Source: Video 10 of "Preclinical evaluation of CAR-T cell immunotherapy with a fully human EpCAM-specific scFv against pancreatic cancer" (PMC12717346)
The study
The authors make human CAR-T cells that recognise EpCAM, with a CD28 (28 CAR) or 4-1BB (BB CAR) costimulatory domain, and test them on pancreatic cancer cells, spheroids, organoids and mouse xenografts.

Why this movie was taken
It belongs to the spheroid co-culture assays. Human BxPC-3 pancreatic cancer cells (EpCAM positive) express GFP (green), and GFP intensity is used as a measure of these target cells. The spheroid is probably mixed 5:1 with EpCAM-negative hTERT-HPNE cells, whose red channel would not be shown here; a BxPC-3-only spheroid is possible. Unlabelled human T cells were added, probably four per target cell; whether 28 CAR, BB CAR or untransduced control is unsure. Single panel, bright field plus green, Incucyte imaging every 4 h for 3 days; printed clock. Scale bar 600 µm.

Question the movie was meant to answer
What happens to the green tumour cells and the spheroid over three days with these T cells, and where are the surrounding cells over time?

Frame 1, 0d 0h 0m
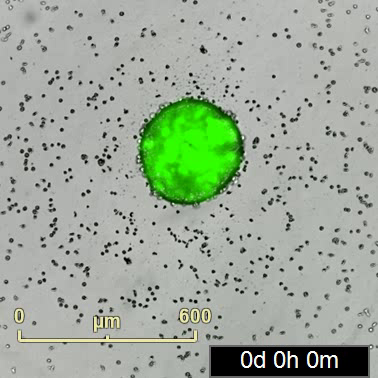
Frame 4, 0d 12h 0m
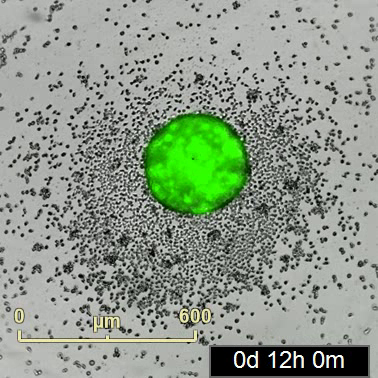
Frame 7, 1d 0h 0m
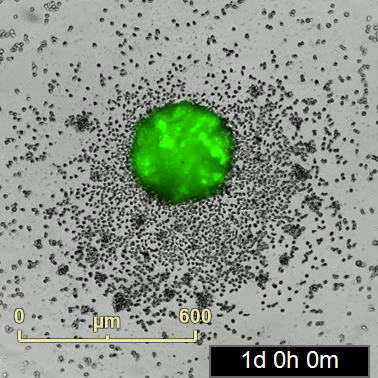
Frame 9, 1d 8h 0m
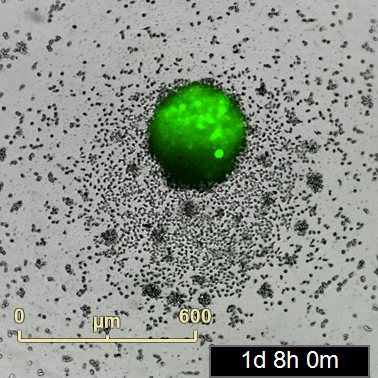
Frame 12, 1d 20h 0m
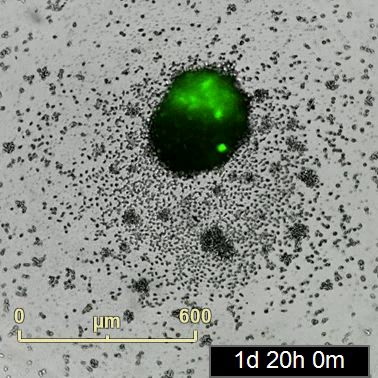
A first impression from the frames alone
The killed side may first have been the underside, rolled into view. In the frames, the bright centre dims at 16-20 h, before the sector facing the dense T cells goes dark (24-32 h), and over the same interval the spheroid moves away from that side. A tiny dark speck seen through the spheroid at 0-28 h lies slightly on the far side of centre at 16 h, but on the dense-T-cell side of centre by 20-28 h. Bright patches on the lateral rim move less. That is roughly what rolling on the well floor would do if the speck is on the lower surface. Inference: T cells beneath the spheroid may kill its underside first, which appears as central dimming because GFP is summed over depth. Rolling would then carry this dead face to the side. The one-sided front would be partly killing from below and partly rotation, rather than only lateral attack. This joins two events the notes treat separately.

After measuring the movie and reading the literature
Tumor ball dims first near densest T cells
In four of four wells with tumor-targeting T cells, the tumor ball first darkened roughly on the side with most T cells; rolling of an already dead underside into view was not supported in the one movie where it was proposed.

Two tests this idea needs come first. Whether the underside was attacked first cannot be tested: there is no depth imaging and the T cells are unlabelled. Whether the spheroid rolled or its pattern merely shifted within the outline was tested and stayed undecided.

The raw events are mostly real. A tiny speck crosses the centre between 16 and 20 h. The spheroid moves about 98 µm away from the T-cell-rich side between 12 and 32 h. The centre dims at 16-20 h. The claimed order fails: the facing sector is at 0.90 and 0.80 of baseline at 16 and 20 h, the centre at 0.97 and 0.89. Early clipping hides part of the central loss. In the less clipped lower quartile the two start nearly together and the facing side is clearly ahead by 24 h.

The speck is a poor marker. In three of three well-tracked steps between 8 and 20 h it departs from the surrounding GFP; in two other steps it roughly agrees. Loose debris is my inference.

In favour of rolling, the GFP pattern shifts against travel by an amount equal to about 24 degrees. But a plain shift fits equally well, the largest steps barely exceed mismatched movies, one later step goes the wrong way, and mask noise gives the same sign in the control. By 24 h the turn is about 10 degrees. That carries an underside patch 0.17 of a radius, whereas the facing rim, at 0.8 radius, is already darkest: 0.50 of baseline against 0.76 at centre. Attached dark T cells may deepen that rim. In the BB CAR 2:1 well the same front forms while the pattern stays within 3 px of its outline and the centre moves 17 px.

In four of four CAR wells the first strong loss lies within 30 degrees of the densest T cells; the one control well loses nothing. Against this, all four wells point almost the same way, density contrasts are weak at 4:1, and the main movie's sector correlation is only 0.50. A shared tilt or flow could set both, so cause is untested.

Fig. 3A shows the part-dark 28 CAR 2:1 spheroid without comment and 3B plots summed GFP; the text passages read do not mention sides or rolling. CAR-T gathering at the periphery first is known (PMC12839577). I favour ordinary outside-in killing biased towards dense T cells, in these four wells only. Slight turning or killing from below may add to it.

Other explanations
Figures for 1, 2 and 4 are main causes of the one-sided front and, with 75% above, sum to 100.
1. Underside killed first, then rolled to the flank: 7%. For: texture shifts opposite to travel at about the no-slip size (22.7 vs 28.6 px); the centre does start dimming about as early as the flank. Against: about 10 degrees by 24 h moves an underside patch only some 0.17 radius, while the rim at 0.8 radius is darkest; no roll in BB CAR 2:1 despite the same front; speck unreliable.
2. Another shared one-sided factor (well tilt, flow, plate position) sets both T-cell position and front: 15%. For: common direction in 4 of 4 CAR wells. Against: cannot be tested without rotated wells.
3. (Separate question: what the texture shift is.) Outline bias rather than rotation: about 45%. For: control well gives slope -0.44 with centroid SD only 1.4 px, as mask noise would, and shift fits as well as rotation. Against: the main centre movement is larger and both edges move.
4. Focus, exposure, bleaching: 3%. Against: control brightens and loss is one-sided.
5. Speck identity: loose debris below the spheroid most likely, inferred only; source unknown.

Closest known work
Nearest opened: PMC12839577 (passages): B7-H3 CAR-T gather at the spheroid periphery at 12 h and enter outer layers by 24 h. Same: outside-in, similar timing. Differs: labelled T cells, no one-sided front or rolling in the passages read. PMC7669268 (opened, passages): study of cytotoxic T cells swarming to tumour masses by CCL3/CCL4 (abstract); tumouroids are held in collagen, so not free to roll. PMC8744335 (opened, passages): CAR-T spheroid assay; dead T cells settling on spheroids disturb readout; no underside-first killing. PMC12520373 (opened, one passage): NK spheroid killing by live imaging; searches for settling, rotation and movement found nothing. PMC12859480 (abstract only): displacement of 3D cultures during time courses as a known confounder. Left as new: at most, a one-sided start aligned with T cells in 4 of 4 wells, an expected variant of the known periphery-first attack; nothing new remains of the rolling claim.

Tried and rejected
Speck as camera or overlay mark (it moves) or clear well-floor mark (moves about 10 px in some steps beyond jitter). Corner smudge as well reference (spoiled by passing cells; replaced by background registration). Rotation versus shift (works on synthetic images, undecided on the movie). Gaps of 2-3 frames (several fell to null level). Five-point flow field (several points tracked implausibly; not used). Equivalent speck in other wells (detector found only jumping texture minima). MOESM12 outline (red fluorescence defeats the mask). Lower-quartile check for clipping (narrowed but did not settle the 16-20 h order).

